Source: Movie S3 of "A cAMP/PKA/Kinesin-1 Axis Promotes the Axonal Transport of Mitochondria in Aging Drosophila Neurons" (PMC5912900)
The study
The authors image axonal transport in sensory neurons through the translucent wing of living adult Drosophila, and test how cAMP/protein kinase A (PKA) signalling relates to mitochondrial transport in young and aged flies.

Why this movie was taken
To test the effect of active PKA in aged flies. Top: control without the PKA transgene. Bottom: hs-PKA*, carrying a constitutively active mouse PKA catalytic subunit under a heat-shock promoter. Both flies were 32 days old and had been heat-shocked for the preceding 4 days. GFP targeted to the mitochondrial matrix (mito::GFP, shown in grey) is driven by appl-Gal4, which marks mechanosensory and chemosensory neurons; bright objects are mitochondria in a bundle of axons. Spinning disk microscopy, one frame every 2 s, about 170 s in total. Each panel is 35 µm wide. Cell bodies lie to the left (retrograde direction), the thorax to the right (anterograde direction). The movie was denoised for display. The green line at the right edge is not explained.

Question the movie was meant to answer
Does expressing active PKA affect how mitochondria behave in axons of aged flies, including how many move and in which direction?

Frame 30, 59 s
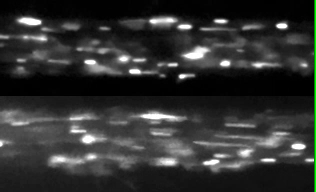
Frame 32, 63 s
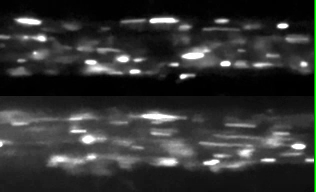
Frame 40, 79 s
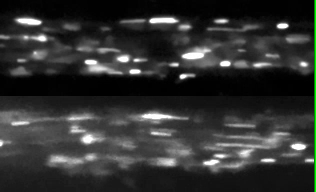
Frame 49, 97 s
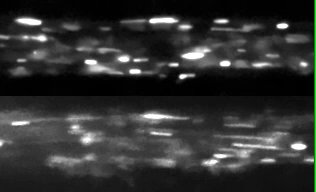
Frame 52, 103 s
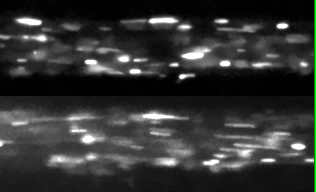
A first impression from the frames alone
A small mitochondrion passes a docked one toward the cell bodies, waits, then appears to return thoraxward. Seen: a small faint mitochondrion moves toward the cell bodies from about 47 s, makes a bulge under the bright docked mitochondrion at about 67-75 s, and lies on its cell-body side at about 81-93 s. The bulge is back beneath the docked one by about 111-125 s and leaves on the thoraxward side by 142-150 s. Established: reversals are rare in this nerve. Inference: if this is one organelle, motor dominance switched after a pause of about 10 s next to other mitochondria, and active PKA could loosen the control of direction. Identity is uncertain because a second faint mitochondrion reached the same place near 97 s. An oblique hazy streak between the bright mitochondrion and a nearby thin rod at about 81-91 s could also hide an exchange of cargoes.

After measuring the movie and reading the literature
Two mitochondria part ways beside a stationary one
In one nerve of one old fly with active PKA, a small mitochondrion appears to have gone back and forth past a large stationary one before heading on toward the cell body, while a different small mitochondrion that had been sitting there all along most likely left in the opposite direction.

What cannot be tested comes first: there are no raw frames, no marked organelles and one hs-PKA* wing, so identity is inferred and a PKA effect is untested.

In this aged nerve a small mitochondrion does turn around beside a large docked one, but it is probably not the one that later leaves toward the thorax. The mover runs in toward the cell bodies at about 0.5 um/s and sits under the docked mitochondrion at 65-75 s. It goes about 3 um beyond, turns, and a bulge is back beneath the docked organelle by about 110-120 s. The turn starts before the second faint mitochondrion arrives, but the two then overlap, so replacement is possible.

Stills hide a third party. A faint resident lies just below the docked mitochondrion from the first frame until frame 64. Then light leaves the site for the thoraxward side, and part of it comes back while a lower-row object continues toward the thorax. The departing object runs about 0.2 um to the side of the mover's arrival row, in 7 of 7 frames against 5 of 5; six of seven static controls moved 0.25 px or less, one moved 1.72 px. The returned object matches the mover's earlier stays (correlation 0.88), not the resident (0.30), and leaves toward the cell bodies. I infer one mover that reversed twice and a separate resident that left, in 1 of 1 event. A swap while they were partly fused remains possible, at about one in ten.

Pausing near a stationary mitochondrion, and transient reversal before the original direction resumes, are described in zebrafish axons; reversing mitochondria are a counted class in fly larval axons. In this wing nerve reversals were called very rare. By eye, 4 of 8 panels in four movies show some turning back, including 1 of 4 controls, so nothing ties it to active PKA.

The source paper counts runs by direction; I found no reversal rate in the passages, Figure 2, or the supplement pages seen.

The docked organelle's tail retracts as the resident leaves, but it makes similar steps at other times, so I do not claim coupling. What is left as new is a single coincidence: a resident departing thoraxward as a visitor turns back. Undenoised kymographs along the two rows, or photoactivation of single mitochondria, would decide.

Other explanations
(1) First reader's version, one organelle returns and leaves thoraxward: needs M1 and the resident to swap during f65-71. Against: rows and the return of an M1-like object to the site. For: they are not fully resolved then. About 0.10.
(2) The object returning from the cell-body side is the second faint mitochondrion M2, moving thoraxward from f37 (x~45) to f50 (x~130). Against: M1 lingers at x131-140 and creeps back by f44, before M2 reaches it. For: they overlap at f50-53 and M2's fate is hidden. About 0.2 that M2 contributes or replaces M1.
(3) Fusion/fission with the docked organelle. Clipped pixels prevent a mass balance; matching excess light of the three stays gives no sign of exchange but cannot exclude it. About 0.1.
(4) Drift, focus or display artefact: sub-pixel drift, no splice, 6 of 7 static rows stable. Below 0.03.
(5) Active PKA loosens direction control: untested with one wing; 1 of 4 control panels also shows a reversal. About 0.1.

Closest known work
Nearest, PMC6579510 (opened, passages): zebrafish sensory axons in vivo; mitochondria at sites with a resting mitochondrion are stationary longer (retrograde 40% to 58%), transient direction changes have longer pauses, original direction usually resumed. Same: pause beside a docked organelle, transient reversal, original direction resumed. Left as new: only the resident leaving the other way in an adult fly nerve, one event.
PMC4732301 (opened, passages): same wing nerve; individual mitochondria 'hardly ever' switch direction. This one appears to switch twice.
PMC4705540 (opened, passages): Drosophila larval axons; reversing mitochondria are a counted class, and moving and stationary ones fuse and divide. No fusion is shown here.
PMC13545989, PMC10011603 (abstracts in search only): TRAK-based motor switching or exclusion; mechanism only.
PMC5912900 (source; opened): counts by direction, no reversals found.

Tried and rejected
Single-organelle reading disfavoured by rows, resident disappearance and light balance. Stays first compared in a wider window gave correlation 0.75 and x 161 for stay 3; narrowed to x146-167, chosen after seeing this because the docked tail changes, it gave 0.88. The first free-object light comparison did not separate the two; the repeat with more frames gave p=0.017, but frames are not independent and noise SD is 372. Row control failed in 1 of 7 windows. Tail retraction as a special coincidence rejected. Automated tracking of M2 mostly locked on a static object at x~70, so its path rests on the kymograph. No reversal rate per genotype from eight panels with different drivers.

